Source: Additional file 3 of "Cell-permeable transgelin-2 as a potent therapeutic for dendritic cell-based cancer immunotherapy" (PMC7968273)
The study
The authors grow dendritic cells from the bone marrow of wild-type mice and of mice lacking transgelin-2, a 22 kDa actin-binding protein (Tagln2−/−), and compare their shape, movement, and interaction with T cells.

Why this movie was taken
It belongs to a set of four, wild-type and Tagln2−/− cells each filmed with and without the chemokine CCL19. This one is Tagln2−/− cells without CCL19. Cells were seeded on plates coated with fibronectin (10 µg/mL) for 10 min at 37 °C, then filmed on an EVOS inverted microscope at 37 °C with 5% CO2. Single panel, apparently transmitted light; no fluorescent marker is mentioned. The methods give one image every 10 s for up to 1 h; the file has 126 frames, and the real time between them is not confirmed. No scale bar or readable clock is seen in the first and last frames. The genotype comes from the caption and file number, not from a label in the frames.

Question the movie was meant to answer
What shapes, membrane extensions and cell body movements do these cells show over time on fibronectin without added chemokine?

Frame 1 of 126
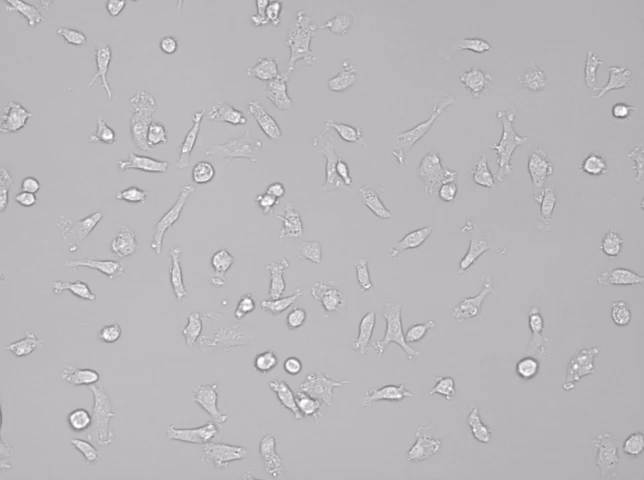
These are dendritic cells grown from the bone marrow of mice lacking transgelin-2, now resting on fibronectin. Such cells normally grip fibronectin through integrins, push the membrane forward with branched Arp2/3 actin, and pull the body and rear along with actomyosin. In other work, transgelin-2 bundles and stabilises actin filaments but also blocks Arp2/3-nucleated branching, and T cells and macrophages without it move less (PMC8060441). Its loss might therefore weaken adhesion and fine protrusions, or shift them toward branched, sheet-like edges. Without added CCL19, the ligand for CCR7, no chemokine cue is imposed, and the movie probes the baseline: what the mutant cells extend, and whether their bodies follow.

The population has already attached to varying degrees. Many cells are elongated, some with a broad, ruffled end opposite a tapering tail, which suggests front–rear polarity, though one frame cannot show direction of travel. A few lie so thinly spread that they barely refract light, as in the flattened, granular cell beside a narrower neighbour in the close-up. Others remain round and bright-edged, so they are probably weakly attached, less mature or dying. Losing transgelin-2 therefore does not prevent spreading or elongation in these cells. Long axes point in many directions, as expected without a gradient. Whether the mutation reduces any of this needs the wild-type movie.

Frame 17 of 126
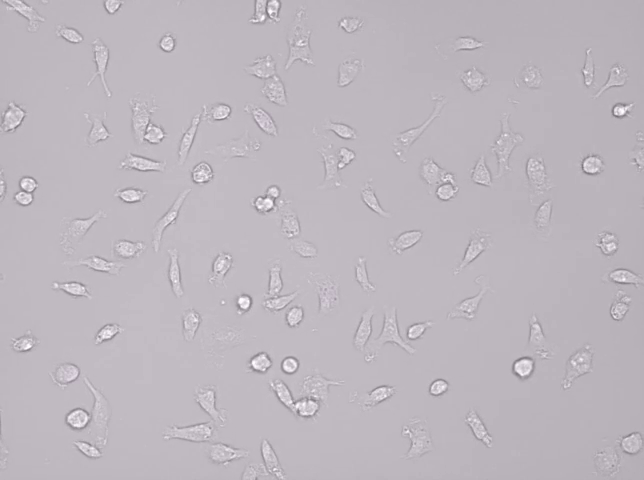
Over this interval the mutant cells mainly remodel their edges in place. Most bodies stay beside the same neighbours, and the small common offset of the field is stage drift, not migration. Extension and retraction occur side by side. A compact, bright cell at upper left spreads and puts out thin arms, and two rounded cells in the close-up lengthen. Meanwhile a spiky cell toward the bottom rounds up, and another draws its ruffled lobe back into an oval body.

At lower left, one elongated cell shifts outward and becomes rounder, while its flattened neighbour develops a tapered process at the end it vacated. That process could be a new protrusion or an edge left narrowed as contact was lost.

Probably local actin assembly pushes membrane out, and actomyosin pulls it back when adhesions fail to hold. Without transgelin-2 both steps still operate, but little turns into net displacement in this short span, about 3 min if the recorded timepoints are 10 s apart. The thinly spread cells look fainter, but overall contrast also drops, so further flattening is uncertain.

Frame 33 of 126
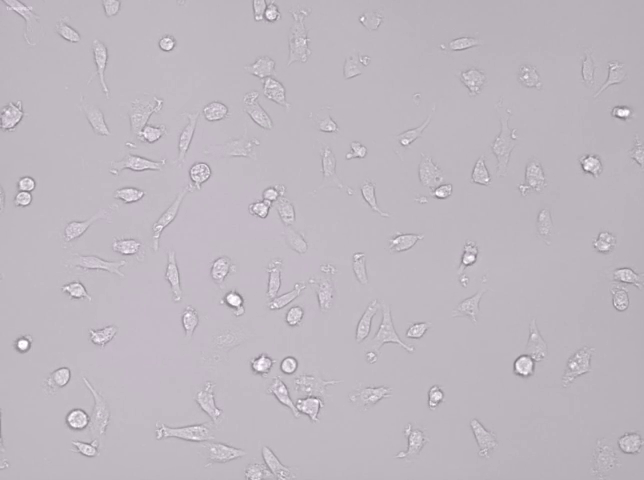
The mutant cells keep cycling between protrusion and contraction, still with little net travel for most bodies. In the close-up, a compact, bright cell breaks its round outline early and holds out a small lobe on its lower side, which shifts around the edge while the body edges slightly the other way. Thus this rounded cell is active, not inert debris, although bleb and actin-driven ruffle cannot be told apart here.

Contraction is clearer elsewhere. Right of centre, an elongated cell draws in its tail and gathers into a bright, compact body. As it does so, faint specks and then a small ruffled patch appear beyond the retracted tail tip, and the patch sharpens while the body is still compact. This looks like the rim of a very thin new sheet pushed out from the old tail end, although a remnant of the earlier tail adhesion is not excluded. At far left, a spiky cell rounds up completely. Conversely, a spiky cell at upper left becomes smoother and elongated, and near the centre a small cell separates from its neighbour, which extends a thin process.

Protrusion and contraction therefore persist without transgelin-2, but most protrusions do not yet lead to sustained movement.

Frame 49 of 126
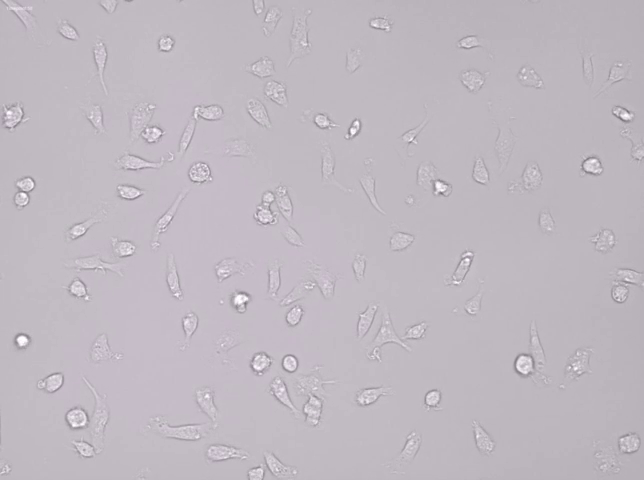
The mutant cells keep turning compact bodies into spread ones and back, and some contractions prove reversible. Right of centre, the gathered cell first joins up with the ruffled patch beyond its former tail, then stretches toward it and becomes a rod with ruffles at that end. The patch therefore probably served as a new front, built by local actin assembly and anchored well enough for the body to elongate into it.

In the close-up, a compact, ridged cell flattens progressively into a thin triangle with a small process, while an oval cell puts out a thin sheet on one side with its body almost in place. Both fit integrin-anchored actin spreading. The bright rounded cell repeatedly loses and regrows its lobe within a few frames; this makes pressure-driven blebbing more likely than a stable ruffle, though neither is proven.

One small cell above the centre does travel, steadily approaching a neighbour by about one cell length as it becomes narrow and compact, and a compact cell near the upper edge advances by about half a cell diameter. So cells without transgelin-2 can sometimes translocate without added CCL19, but most still remodel in place.

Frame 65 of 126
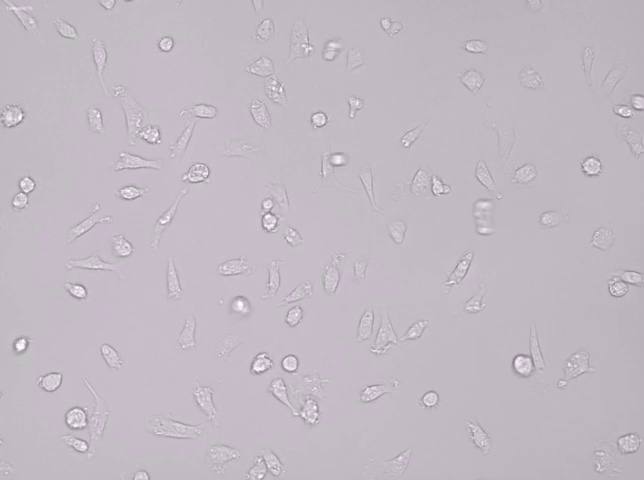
The attached mutant cells now redistribute their protrusions, and some appear to switch which end spreads. In the close-up, the tapered cell near the lower edge broadens at its former tail and narrows at the opposite end. Above, an elongated cell withdraws the arm that reached its neighbour, then ruffles and widens at the other end. Local actin assembly has probably shifted to the new front while contraction drew in the old one. Another cell ends in two competing lobes, and a cell at upper left sends out a long process with a ruffled tip. Without transgelin-2, polarity can still form, but it is often short-lived or divided.

Most bodies stay near their neighbours. Above the centre, the small cell, probably the earlier traveller, shifts about one cell length away from its neighbour, which rounds up.

The bright blebbing cell becomes compact and finally blurs in place, perhaps lifting off. Blurred cells crossing the field are floating in the medium, so their faster movement is drift, not migration.

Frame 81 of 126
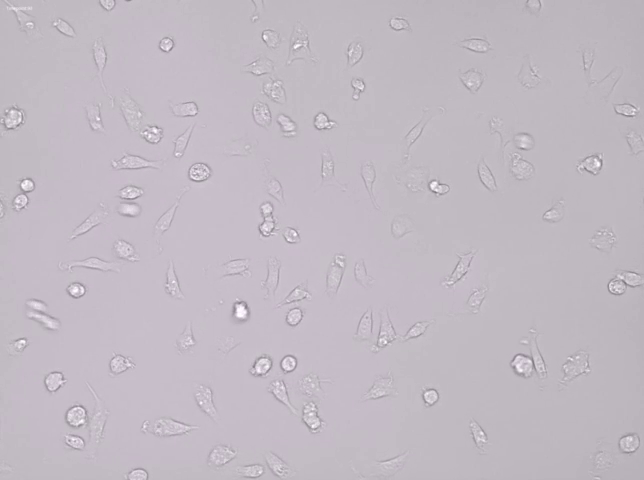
Rounded mutant cells are now switching into protrusive or spread states, while attached cells broaden or draw out processes. In the close-up, a smooth rounded cell near the upper right begins to form lobes about midway and keeps them. Another round cell shifts its lobe to the opposite side, then withdraws it, so its polarity does not last. At far left, a bright round cell flattens late, probably as integrin contacts spread. Right of centre, one cell flattens into a broad, faint sheet beside a compact neighbour, another draws out at both ends, and a lower spindle opens into a fan.

Most bodies stay near where they were, but a few keep moving. The small cell above the centre continues in the same direction with a broader front and a knob-like rear, so its polarity is sustained. At upper left, an oval cell ruffles on one side and creeps that way, leaving the elongated neighbour it had been touching. Without transgelin-2, actin assembly can therefore build sheets and processes and, in some cells, a lasting front.

I suggested that the bright blebbing cell was lifting off, but it returns to focus in place, becomes strongly lobed and then compacts; strong cortical contraction, perhaps in a dying cell, could explain this. A blurred cell in the upper centre slows and sharpens beside attached cells, probably settling from the medium.

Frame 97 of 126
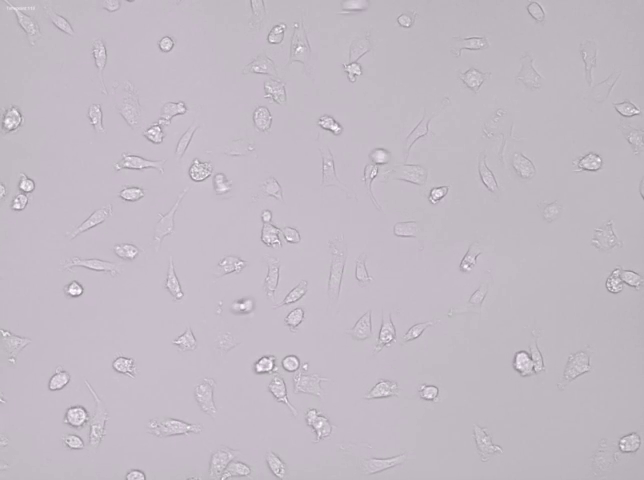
The mutant cells still build and dismantle protrusions around fairly stationary bodies, now sometimes near a neighbour. In the close-up, the broad, thin cell pushes a ruffled lobe toward an adjacent tapered cell. The lobe later draws back and the sender's outline smooths, while the neighbour narrows and thickens. Contact-triggered contraction is possible, but actual touch is unclear, and a floating cell drifts close to them.

The small travelling cell above the centre reaches the narrowed end of a thinly spread cell and stays beside it with its rear knob still behind it, so it is crawling with a maintained front and rear. At upper left, the oval cell also creeps on, pushing a small ruffle toward a spiky, round neighbour.

Below, an elongated cell loses the thick ruffle at one end, then extends a thin process from that same end and flattens along its axis. Its polarity therefore outlasts the ruffle, probably because actin assembly continues there on new fibronectin contacts. A nearby thin sheet reshapes into a blunt-ended block.

Adhesion fails elsewhere: a lobed cell in the upper centre, probably the one I thought was settling, drifts away blurred, so it had not attached firmly. The bright blebbing cell also leaves focus again nearly in place, consistent with loose tethering. This alone does not show an effect of transgelin-2 loss.

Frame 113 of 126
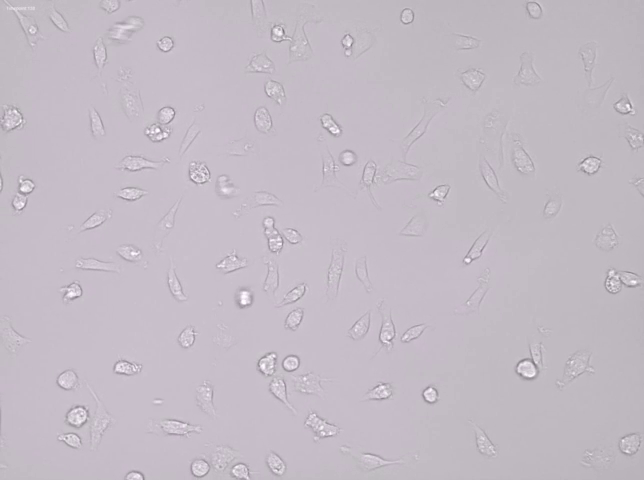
The mutant cells keep swapping one shape for another, and several withdraw one process while building another. Right of centre, a compact cell stretches into a rod, and the cell below it loses its long lower process as its opposite end ruffles and lengthens, so its active end has probably switched. In the close-up, the blunt block opens into a thin triangle, and an upper elongated cell builds a ruffled tip at the end of its process, probably by local actin assembly.

The broad cell regrows its lobe toward the tapered neighbour and keeps it there. The neighbour holds its tail and stays in place, which weakens my suggestion of contact-triggered contraction.

Contraction acts alongside: at lower right a lobed cell becomes a smooth sphere and stays round, whereas a ruffled cell in the central cluster rounds and then lengthens again. A floating cell drifts in the close-up, then holds position, perhaps settling.

Net travel stays small for most bodies, but the small travelling cell slides along the side of the spread cell it had reached and continues beyond the middle of it, moving about one cell diameter. At upper left, the oval cell rounds up against its spiky neighbour. So the encounter does not stop the one cell, while the other comes to rest beside its partner.

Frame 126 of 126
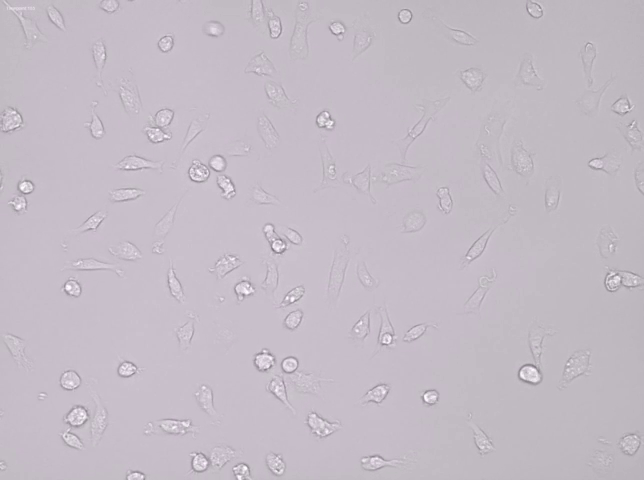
Most mutant cells end the movie as they began, trading protrusion against contraction around nearly stationary bodies. Right of centre, the rod-shaped cell sends a long process from one end, tipped with a small ruffle, so actin assembly is probably concentrated there. The cell below rolls its ruffled end into a loop. In the close-up, the tapered cell beside the broad one flattens into a triangle while keeping its tail, and the thin triangular cell relaxes into a rounded sheet, perhaps losing corner adhesions while its interior stays attached.

Contraction continues too: a cell near the bottom pulls in one long process, and an oval cell at lower left rounds up, leaving a thin strand.

The bright blebbing cell refocuses with a lobed outline, only about half a diameter from where it began, which strengthens the case for a tether. The round cell I thought was settling drifts away, so it was not firmly attached.

Movement is uneven. Cells that can be followed from first to last frame mostly end within about a quarter of a cell diameter of their start, but several crawl one and a half to two and a half diameters, and the small travelling cell covers about five. Without transgelin-2 or CCL19, these cells remain protrusive and a minority translocate persistently; whether that is a defect needs a matched wild-type movie.

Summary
Dendritic cells lacking transgelin-2 adhere to fibronectin, probably through integrins. Actin assembly then likely pushes their edges out, and actomyosin pulls them back when adhesions fail to hold. A small timepoint counter runs ahead of the frames (it reaches three digits at frame 82), so the file skips some timepoints; at 10 s per timepoint, as the methods state, the movie lasts about 26 min. At the start, round, elongated and thinly spread cells already coexist. By frame 33 (about 6 min), some cells had contracted: one right of centre gathered into a compact body while a ruffled patch appeared beyond its retracted tail, and a far-left cell became a sphere. By frame 65 (about 13 min), the first of these had stretched toward the patch into a rod, and other cells had shifted protrusion to a different end. By frame 97 (about 19.5 min), the far-left cell had spread again, and several cells had flattened. At frame 126 (about 26 min), the rod-shaped cell, having shortened in between, bore a long process tipped with a ruffle. Most bodies stayed near their neighbours, while a minority crawled steadily throughout.

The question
Without added CCL19, these cells show spindles, triangles, thin sheets and spheres. They extend ruffled lobes, thin sheets and tapered processes, which often retract or change ends. Most bodies reshape nearly in place: 22 cells tracked from first to last frame shifted by a median of about a quarter of a cell diameter. Several move farther. Cells at lower left and near the bottom cover about one and a half diameters, an oval cell at upper left and a compact cell near the upper edge cover two or more, and a small cell above the centre covers about five, with a persistent front and a trailing knob. Blurred cells that cross faster are floating. The movie answers the question well for shape and extensions (compare frames 1, 33, 65, 97 and 126) and for relative movement, but no scale gives speeds, and the thinnest cells could not be tracked reliably. It cannot show whether transgelin-2 loss causes any of this. The control is also uncertain: the file captioned as wild-type without CCL19 carries an on-screen label of Tagln2 knockout with CCL19, and the file captioned as knockout with CCL19 is unlabelled like this one. Cell-body displacement over 10 min was broadly similar in all four files, so no clear difference can be claimed.

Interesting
First, the cell right of centre contracted while a ruffled patch formed beyond its old tail, then stretched toward that patch (frames 26 to 47), shortened by frame 97, and lengthened again. A thin new front that the body later fills could explain this; a leftover adhesion is less likely. I am fairly sure of the sequence, less of the mechanism. Imaging paxillin and F-actin, with integrin blocking, would test it.

Second, one small cell migrated persistently for the whole movie, passing along a spread cell without stopping, while most cells around it stayed put. It may be a more motile state of the same cells or another leukocyte type, since bone-marrow cultures grown with GM-CSF can contain granulocytic cells as well (PMC6120981). Confidence in the migration is high and in its identity low. CD11c and Ly6G labelling would decide.

Third, at lower right an elongated cell stays beside a compact round cell. Its ruffled end advances past the round cell's flank (roughly frames 29 to 81), then withdraws as its opposite end ruffles. This could be stable adhesion or chance proximity; membrane labels and gentle flow would separate these, and viability dye would show whether the round partner is alive. A bright blebbing cell also left focus and returned repeatedly, ending about half a diameter from its start; it can be followed throughout, so replacement by a floating cell is unlikely. Loose tethering with strong cortical contraction, or early death, could explain it; Annexin V and a myosin inhibitor would help.

